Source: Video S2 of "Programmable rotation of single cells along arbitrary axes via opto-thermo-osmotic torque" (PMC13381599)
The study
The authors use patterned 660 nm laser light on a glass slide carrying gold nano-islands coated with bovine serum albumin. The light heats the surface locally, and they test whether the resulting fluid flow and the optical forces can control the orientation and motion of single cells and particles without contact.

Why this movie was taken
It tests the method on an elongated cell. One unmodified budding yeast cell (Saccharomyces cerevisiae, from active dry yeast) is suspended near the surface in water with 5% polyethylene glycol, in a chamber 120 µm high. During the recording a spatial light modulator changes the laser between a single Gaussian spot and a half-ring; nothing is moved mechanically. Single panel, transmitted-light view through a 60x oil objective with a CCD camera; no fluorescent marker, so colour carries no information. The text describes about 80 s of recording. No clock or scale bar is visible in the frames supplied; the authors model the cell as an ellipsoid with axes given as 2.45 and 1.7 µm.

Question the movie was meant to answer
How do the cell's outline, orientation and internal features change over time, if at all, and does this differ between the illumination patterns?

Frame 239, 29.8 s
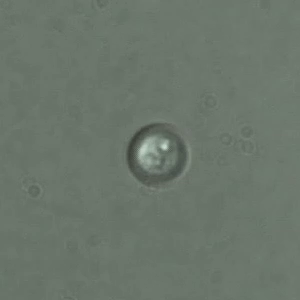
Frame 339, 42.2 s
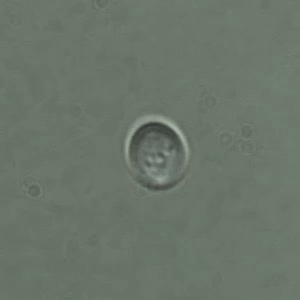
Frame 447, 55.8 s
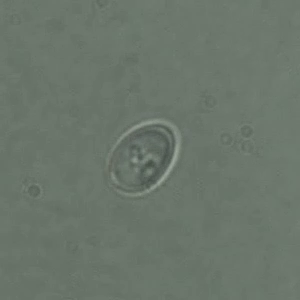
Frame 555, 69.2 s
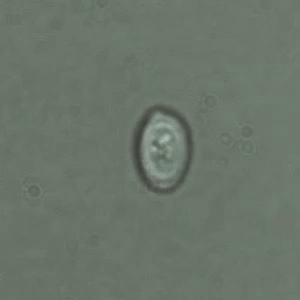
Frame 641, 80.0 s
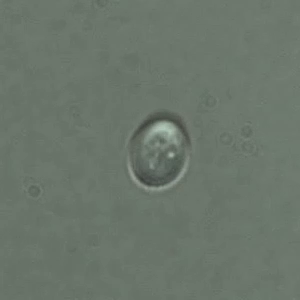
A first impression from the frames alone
A nearly axisymmetric walled cell spins steadily about its own long axis. Seen: the outline stays oval while granule views recur in order, and the pointed pole shows its corner on the same side view (61.6 and 64.0 s). Established: gradient forces on a uniform body of revolution give little torque about its symmetry axis. Inference: the steady spin needs viscous shear from heat-driven flow, scattering asymmetry in an uneven intensity, or optical grip on the off-axis granules. If the granules supply the grip, roll speed should vary with roll phase; if shear does, speed should be nearly uniform. The driver can therefore be tested within this movie.

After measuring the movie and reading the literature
Laser-heated flow rolls a yeast cell lengthwise
In the one yeast cell filmed, a single laser spot makes the cell roll about its long axis, roughly once every 1.5 seconds, as its makers already report, and the movie is too coarse to show what drives it or whether its speed changes within a turn.

The driver of this roll cannot be identified from the movie: the needed control, a Gaussian spot on bare glass, is not among the movies, and the proposed within-movie test was uninformative. What is seen is one cell in one movie.

Between 51 and 67 s, under the single Gaussian spot, the cell lies on its side and rolls about its long axis. Its outline hardly changes (semi-axes 45.0±0.9 by 32.4±0.5 px) and does not follow roll phase, while its contents do. After alignment, 45 of 65 frames have a match of at least 0.90 against a background near 0.45; eight frames match poorly. Sorted by phase, the views form a loop in which a granule crosses one way dark and a bright spot consistent with it returns the other way, as expected above and below focus. Orbit scores beat shuffled orders, 5.6 against at most 2.7, but the opposite contrast scores 5.0, and bright features moved the wrong way at the longer lag. The opposite sense thus rests mainly on tracks seen by eye. The pole corner recurs in three of three inspected frames of one view.

The roll is sustained rather than steady: ten turns took 1.25-1.80 s, 40.5±5.0 RPM. The authors plot nine turns from about 21 to 48 RPM.

The reader hoped speed against roll phase would separate shear from optical grip. The best fit gives about 21% modulation, bootstrap 11-41%. But in five of five simulations, uniform turning about an axis 2.5 px off centre gave a false 21-35%, while centred cells gave 1-7%. Only modulation well above 40% is argued against. The logic is also weak: a static gradient force can ripple a spin but not sustain it, and scattering predicts uniform speed as shear does (inference).

The best-supported explanation is the authors': off-centre heating drives a surface flow that shears the cell round. Their simulation spans the measured speed, and a sphere also turns on this platform. The bare-glass control used only the half-ring. Repetition in the first Gaussian stretch was not shown.

The finding is in the source text, Fig 3, Fig 4c and Fig S10; Fig 1 and Fig S5 were not viewed as images. A review from the same group already describes thermo-osmotic yeast rotation at about 1 Hz, and PMC7615027 measures particle roll. The authors say instantaneous angle could not be extracted; this movie, as decoded, does not supply it reliably either. Nothing new is established.

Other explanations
1. Refocusing or rocking instead of rolling: <5%. For: the automated sense test was mixed. Against: views follow one ordered loop and tracked granules cross as dark and return as bright.
2. Optical grip on off-axis granules as main driver: about 3%. A static conservative gradient force averages to zero work over a turn, so alone it could modulate but not sustain spin (established mechanics). No stall seen.
3. Scattering force from an off-centre beam on the whole cell as main driver: about 12%. It also predicts nearly uniform speed, so the proposed test cannot separate it from shear. No control here excludes it.
4. Shear plus a real phase-locked ripple of 10% or more (overlaps with the best explanation): about 20-30%. The off-centre corner could also cause ripple under pure shear.
5. Sampling alias (60 deg step could be 300 deg backwards): unlikely. The authors' 21-48 RPM values correspond to 10-23 frames per turn at 8 fps. Absolute sense not independently tested.

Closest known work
PMC13381599 (source, opened): same movie, same rolling, same shear explanation.
PMC9882580 (opened, passages), the nearest independent paper: review from the same group describing opto-thermo-osmotic out-of-plane rotation of a trapped S. cerevisiae cell near a substrate at about 1 Hz, faster with more heating power. Differs: two beams (785 and 532 nm); no phase-resolved speed in the passages read.
PMC7615027 (opened, passages): roll rotation and its measured speed for a microparticle in a hydro-thermophoretic trap. Differs: a particle, a different trap.
PMC12893283, PMC13161375 (abstracts only): other flow-driven rotation schemes.
Left as new: nothing established; only the unanswered question of phase-resolved speed.

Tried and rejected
Region segmentation failed on broken outlines; replaced by radial ellipse fits. Recurrence without alignment gave only weak peaks. Phase-binned speed in the tracking's own phase gave 1.9% modulation (p=0.88), but that phase scale partly builds in a constant rate, so it is not evidence of uniformity. The 21% modulation after geometric warping (permutation p<0.001) was rejected because the off-centre control reproduces it. The longer-lag bright shift came out the wrong way. More frames of the main movie could not be opened. Not run: free axis offset on real data, aligned recurrence for 0-20 s.

